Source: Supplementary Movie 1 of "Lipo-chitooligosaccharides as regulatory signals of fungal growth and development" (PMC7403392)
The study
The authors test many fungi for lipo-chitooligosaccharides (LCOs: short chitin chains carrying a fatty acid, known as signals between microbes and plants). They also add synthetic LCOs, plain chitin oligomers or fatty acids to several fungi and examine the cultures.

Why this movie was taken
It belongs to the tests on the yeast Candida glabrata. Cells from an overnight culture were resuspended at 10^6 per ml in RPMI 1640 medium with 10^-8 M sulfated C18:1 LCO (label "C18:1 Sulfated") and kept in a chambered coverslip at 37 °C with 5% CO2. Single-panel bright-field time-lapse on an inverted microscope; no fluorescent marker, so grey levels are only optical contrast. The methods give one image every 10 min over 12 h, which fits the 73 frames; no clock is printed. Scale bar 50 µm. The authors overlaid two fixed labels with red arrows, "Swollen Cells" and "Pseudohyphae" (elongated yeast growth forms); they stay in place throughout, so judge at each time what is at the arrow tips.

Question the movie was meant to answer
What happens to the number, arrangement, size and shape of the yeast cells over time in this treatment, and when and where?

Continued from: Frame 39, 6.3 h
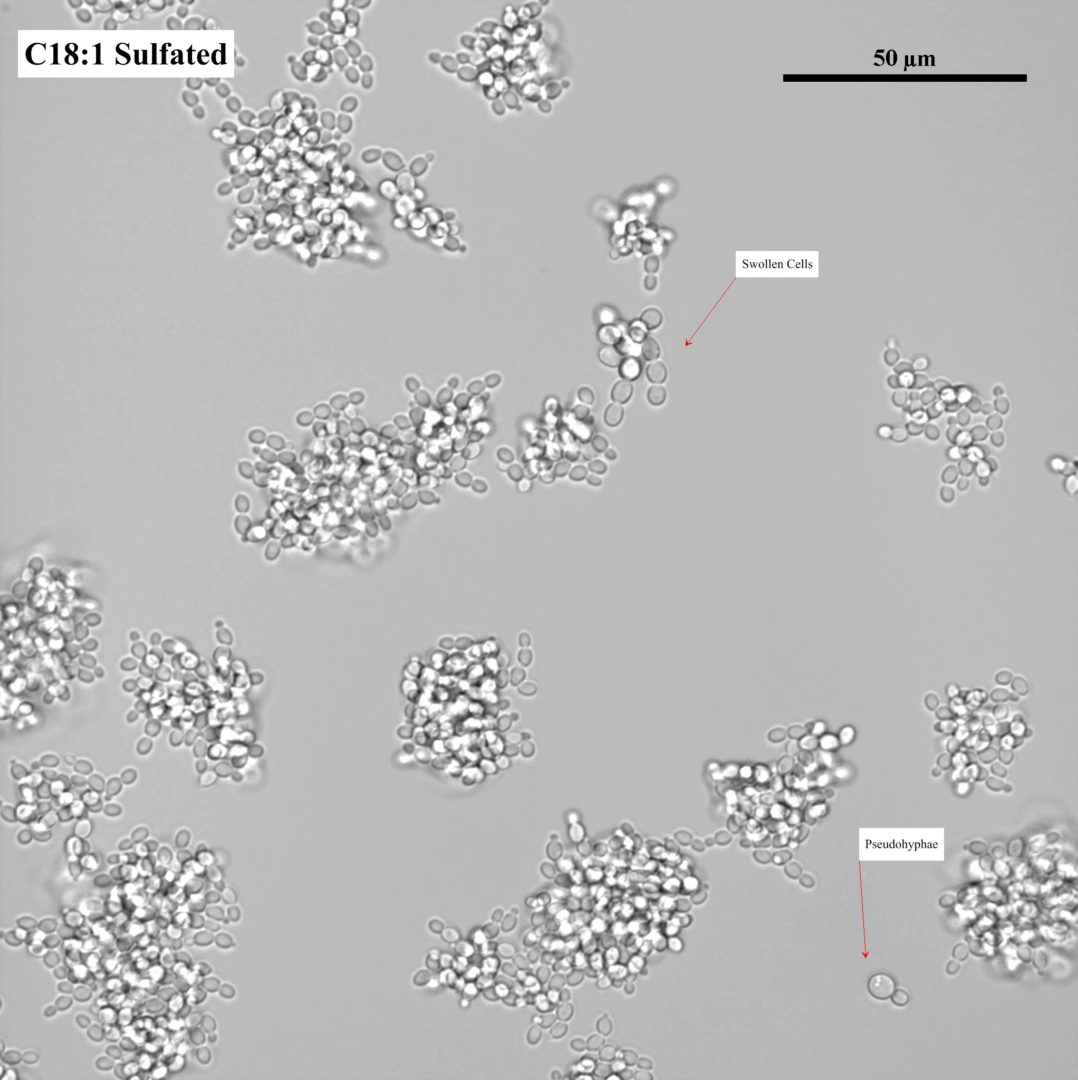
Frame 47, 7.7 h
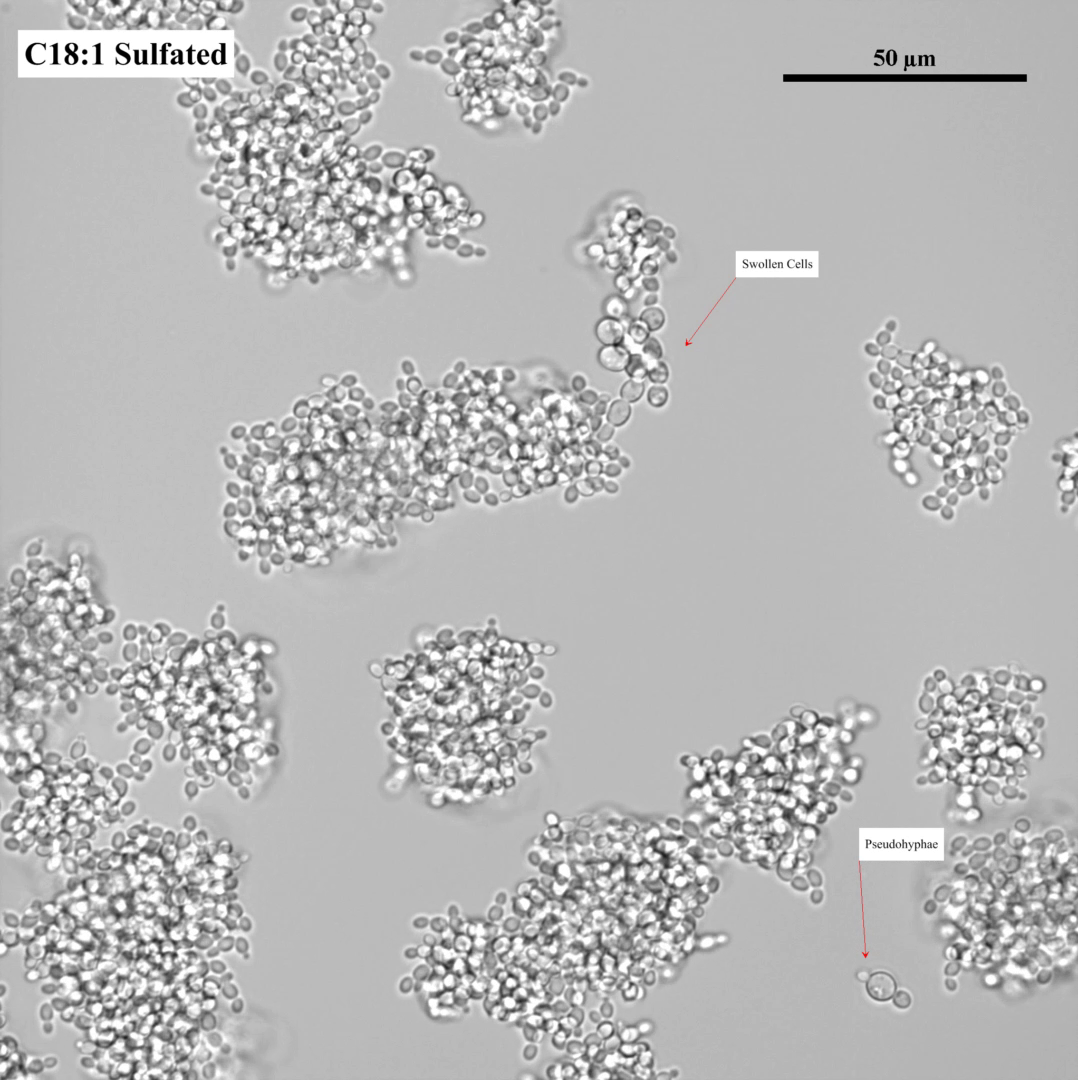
The yeast's two growth behaviours now diverge further. In the slow group beside the swollen-cells arrow, several cells round up and enlarge from about 4–5 to 5–6 µm, so swelling is no longer confined to the lone daughter near the other arrow. Clear, granule-dotted interiors fit enlarged vacuoles, though bright field cannot prove this. Probably growth continues while division lags. The arrow tip itself still lies in medium, just beside the group.

The lone swollen daughter levels off at just over 6 µm by about 7.2 h and then, between 7.5 and 7.7 h, makes her first bud, nearly opposite the junction with her mother. She took over four hours from her own emergence to bud, so she is slowed rather than permanently arrested; her small mother has not budded again. The new bud lies just below the pseudohyphae arrow tip, but it is round and shows no elongation yet.

Elsewhere ordinary budding fills gaps: the mid-left colonies fuse by about 7.2 h, and short oval-celled chains link the left-hand colonies and bridge the swollen group to neighbours above and below. Proximity to small, rapidly budding cells in the same medium favours cell-to-cell differences over a uniform LCO response.

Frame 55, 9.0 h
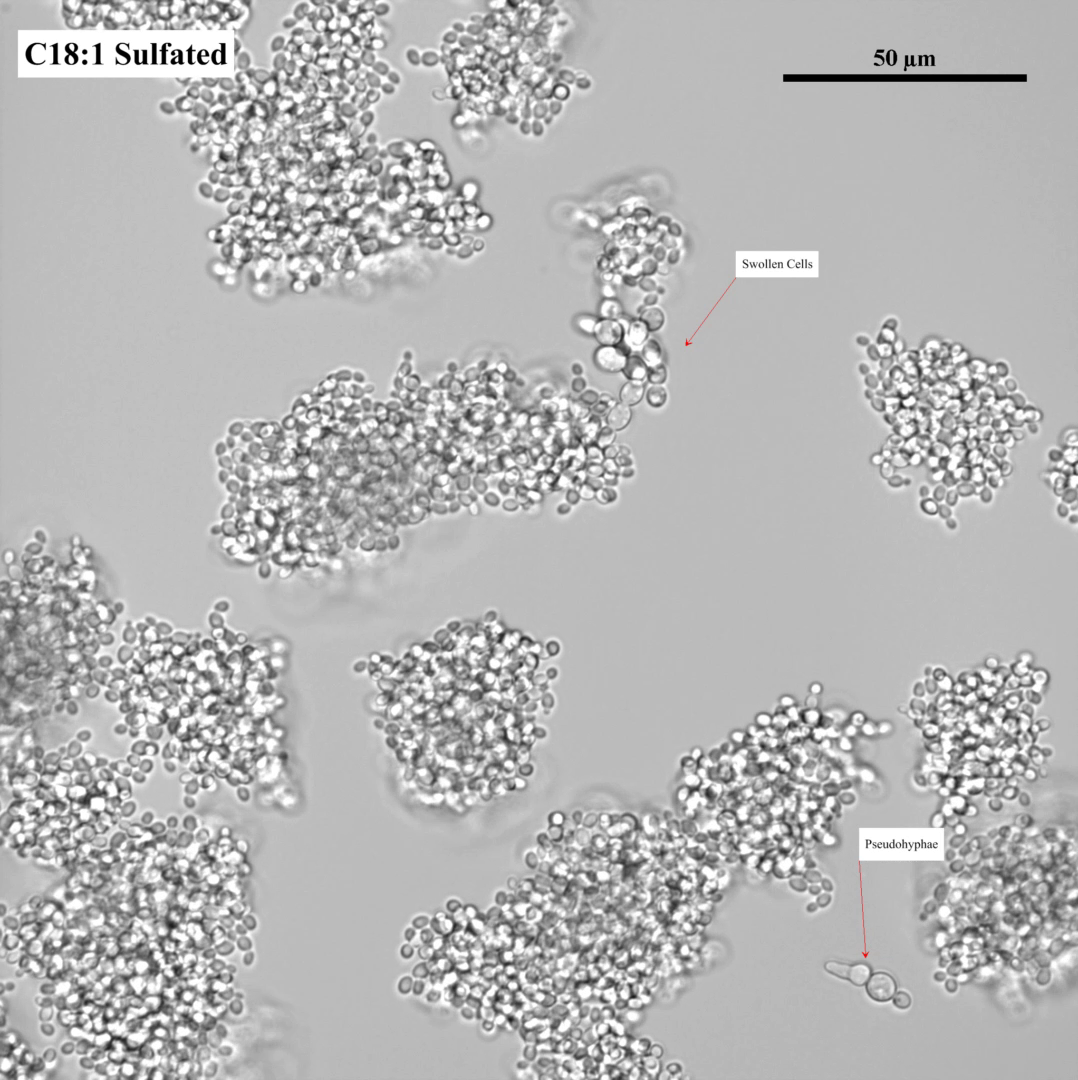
The swollen daughter below the pseudohyphae arrow has switched from swelling to polarised growth through her first bud. That bud, round and about 2 µm at 7.7 h, is already about 7 µm long by 8.0 h, then lengthens more slowly to nearly 10 µm while its base rounds out to about 4 µm, leaving a narrow outgrowth roughly 5 µm long. Wall delivery probably stayed focused at the tip instead of switching to even expansion. The swollen cell stays near 6 µm and her small mother barely changes, so growth seems channelled into one site. This is the first clear elongation here and fits early pseudohyphal growth, but I cannot tell whether a septum divides base from outgrowth, and one example cannot define a filament.

The swollen group stays enlarged. One of its largest cells makes a round bud at about 8.0 h that soon becomes a blurred projection, about 4 µm long and 2.5 µm wide, and then stops lengthening. That cell too is slow rather than arrested, and its bud may be mildly polarised, although defocus could stretch it.

Elsewhere oval cells keep budding, but the area colonies cover grows only about 15%, against over 40% in the previous interval. Spread is therefore slowing, though merging and upward piling, as in the right-hand colony, hide some growth. Clear elongation from a swollen cell alone again suggests cell-to-cell variation, with an LCO role untested.

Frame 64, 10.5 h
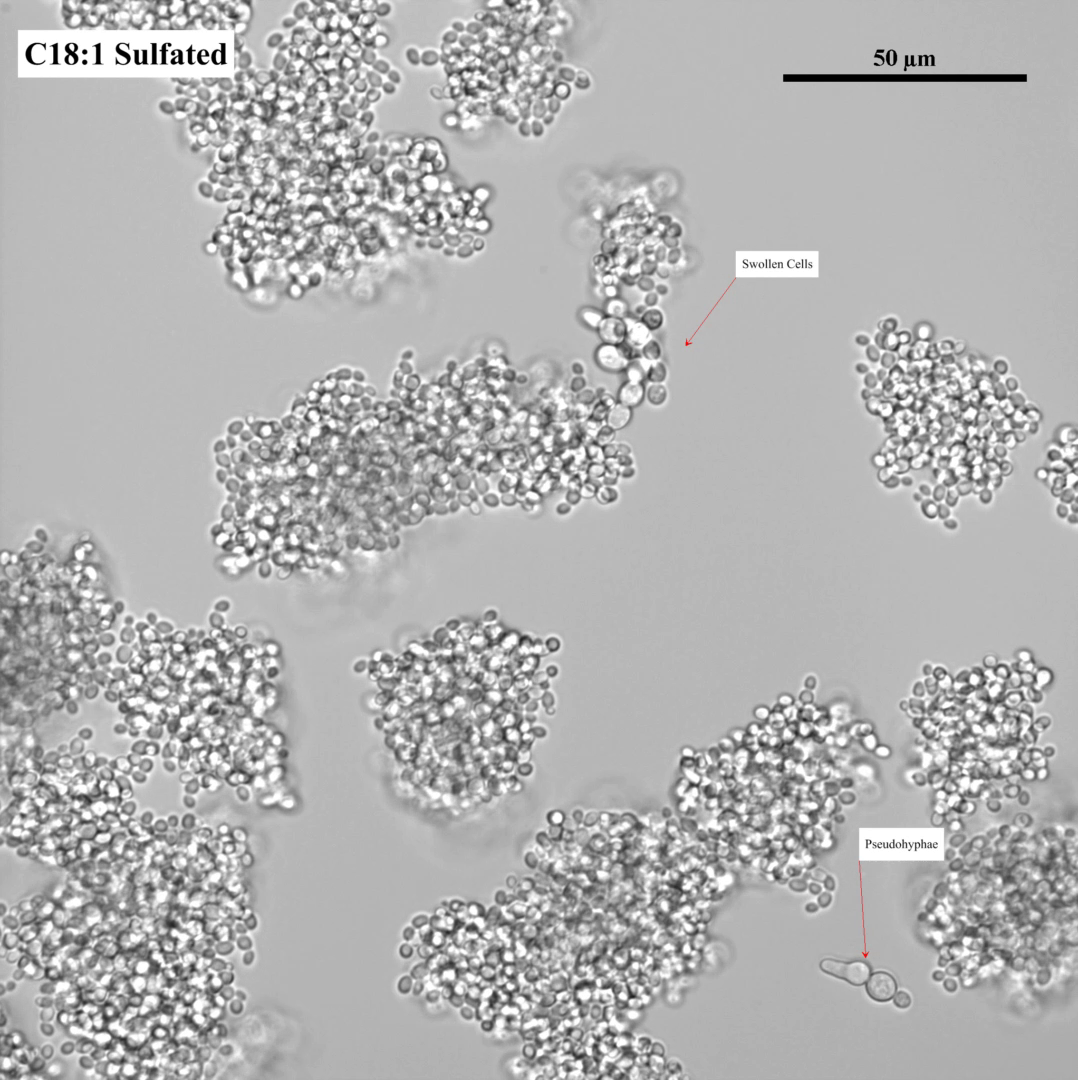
The yeast population is slowing markedly. At the earlier pace of one doubling in about 1.5 h, the colonies should have widened clearly, yet the area they cover grows only about 5%, and many rim cells stay in place with only scattered additions, such as at the far-right group. Nutrients are probably running low, or acid and crowding are limiting the cycle, although stacking could hide some births. Along several colony edges, blurred chains come into sharper focus, more likely cells settling or shifting than new growth.

The lone lineage below the pseudohyphae arrow still grows, but slowly: the tapered bud lengthens by only about 1 µm, to roughly 11 µm, while its rounded base widens from about 4 to 5 µm and the narrow point thickens into a blunt, finger-like end. Wall expansion has therefore probably become less tightly focused at the tip. The swollen parent and her own small mother hardly change, and no further segment appears, so this remains a short pseudohypha-like chain.

The swollen group holds at roughly 5–6 µm. Its upper projection stays attached and about 4 µm long.

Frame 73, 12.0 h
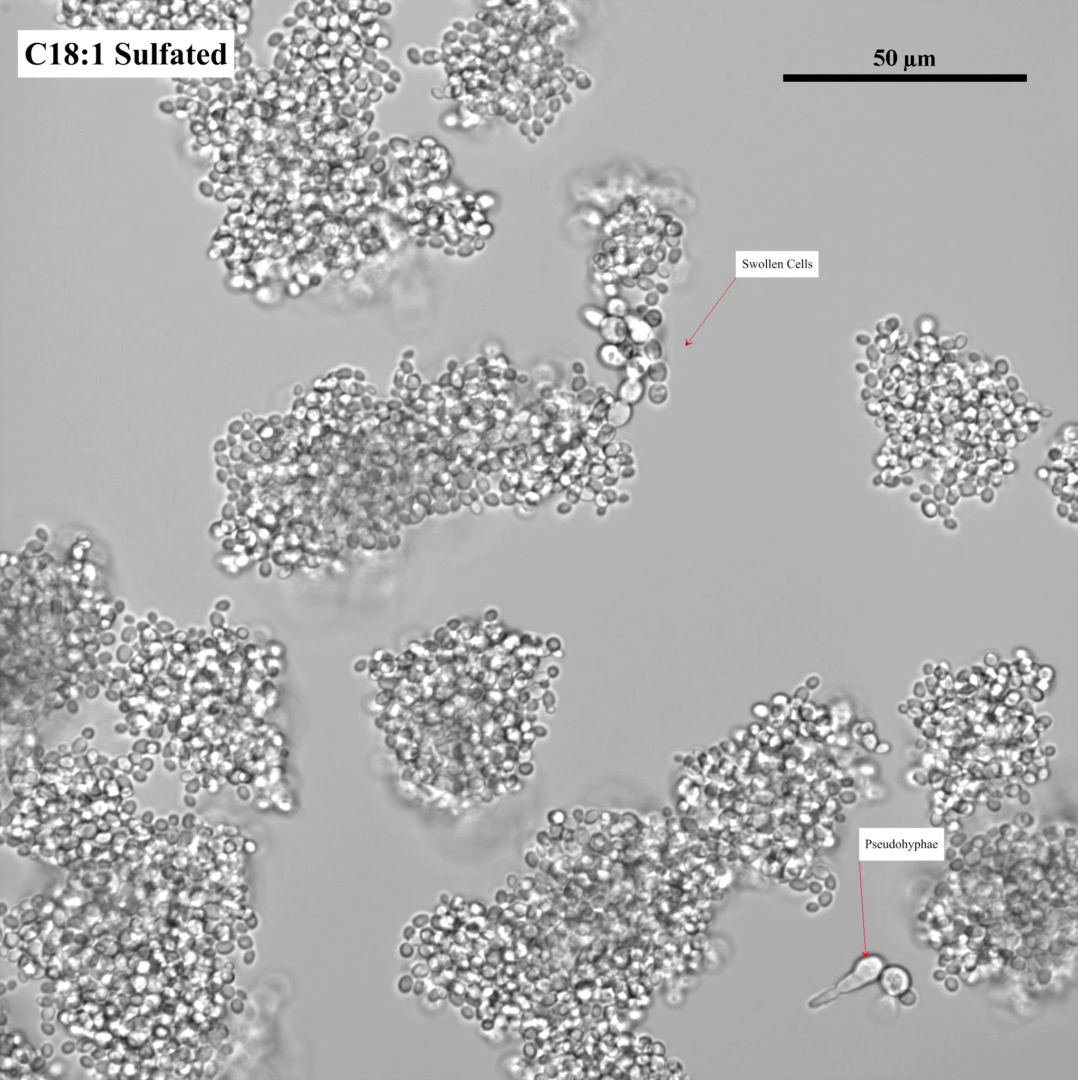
The lone lineage starts two new outgrowths while the rest of the population nearly stops. Its chain pivots by about 10.7 h, probably as the unattached cells tip over, and the tapered cell first looks shorter because it is tilted. From about 11.5 h its blunt tip sprouts a new bud, which grows to about 6 µm long and under 2 µm wide by 12.0 h, roughly 12 µm per hour. A constricted neck separates it from the tapered cell, which again spans about 11 µm, so the gain to roughly 17 µm is a second elongated cell rather than further extension of the first. Elongated cells joined end to end with a constriction are what defines pseudohyphae (PMC3873432), although no septum is resolved and this chain is very short.

Beside the swollen parent a blurred body appears by about 11.2 h and widens steadily while staying attached. It is probably her second bud, growing out of the focal plane, so its size and shape are uncertain. Her small mother stays attached and unbudded.

The swollen group remains enlarged, and its upper projection neither separates nor lengthens. Colonies hold their outlines, with only a few rim buds added, as at the right-hand colony, consistent with nutrient limitation or crowding. After 12 h, ordinary budding dominates and altered forms remain rare; without a control, an LCO effect stays unproven here.

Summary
*Candida glabrata* multiplies by budding: a mother directs wall growth to one site, and a septum then divides her from her daughter. Sparse round to oval cells, about 45, settle and begin budding within the first hour or so. Their number reaches about 100 by 1.8 h (partly late settlers), 200 by 3.3 h and at least 400 by 4.8 h, a doubling time near 1.5 h. Daughters stay beside their mothers, so rosettes become piled colonies that merge from about 4.8 h. Two slow lineages depart from this programme. A lone founder makes one bud at 3.3 h; that daughter outgrows her and swells to about 6 µm by 6.8–7.2 h. From 7.7 h the daughter's own first bud elongates to about 11 µm, and from 11.5 h its tip makes a second elongated cell, giving roughly 17 µm at 12 h. A group beside the swollen-cells arrow enlarges to 5–6 µm by 7.7 h and stays large; one of its cells makes a blurred, mildly elongated bud. Colony spread slows after 7.7 h and almost stops between 9.0 and 12.0 h, probably through nutrient limitation, acidification or crowding.

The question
The movie answers the descriptive question clearly for arrangement and for when and where shape changes, but only partly for number, because stacking prevents counts after about 4.8 h. The 0.0, 1.8 and 4.8 h frames show scattered oval cells becoming budding colonies, with both arrow tips empty. The 9.0 and 12.0 h frames show swollen cells in the group beside one arrow tip, and one swollen cell carrying an elongating chain at the other. Nearly all other visible cells stay small and oval. The 12.0 h chain has two elongated cells with a constriction between them, as pseudohyphae do (PMC3873432), but no septum is resolved. Without an untreated control, the movie cannot show that the LCO caused either form.

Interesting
1. Both altered lineages divided slowly beforehand: the lone founder made one visible bud in 12 h, and the swollen group had few cells. Growth may outrun division in a heritable state, such as altered ploidy or the mitochondrial deficiency that gives slow-growing "petite" *C. glabrata* (PMC10653939). The association is clear, but it rests on two lineages, and large upper-centre cells later made normal daughters. Recover the cells, regrow them with and without LCO, and measure DNA content and respiration.

2. It was the newborn, not her mother, that swelled, and she then polarised her own bud. In the paper's second time-lapse, with a different sulfated LCO, a newborn likewise outgrows the older cells of a slow chain, to about 7 µm, before budding a long tube. Isotropic and polarised growth can thus follow each other within one cell's lifetime; the sequence is well supported, its mechanism is not. Tagged septin, a polarity marker and a chitin stain would show whether polarity persists and where septa form.

3. Colonies stalled together despite open medium between them, while the lone chain started a new elongated cell that grew about 6 µm in half an hour, nearly as fast as the first. A shared limit on division may spare this lineage, perhaps because it is isolated from crowded neighbours; confidence is moderate, since stacking hides births. Replace the medium at 9 h and track single cells under perfusion.

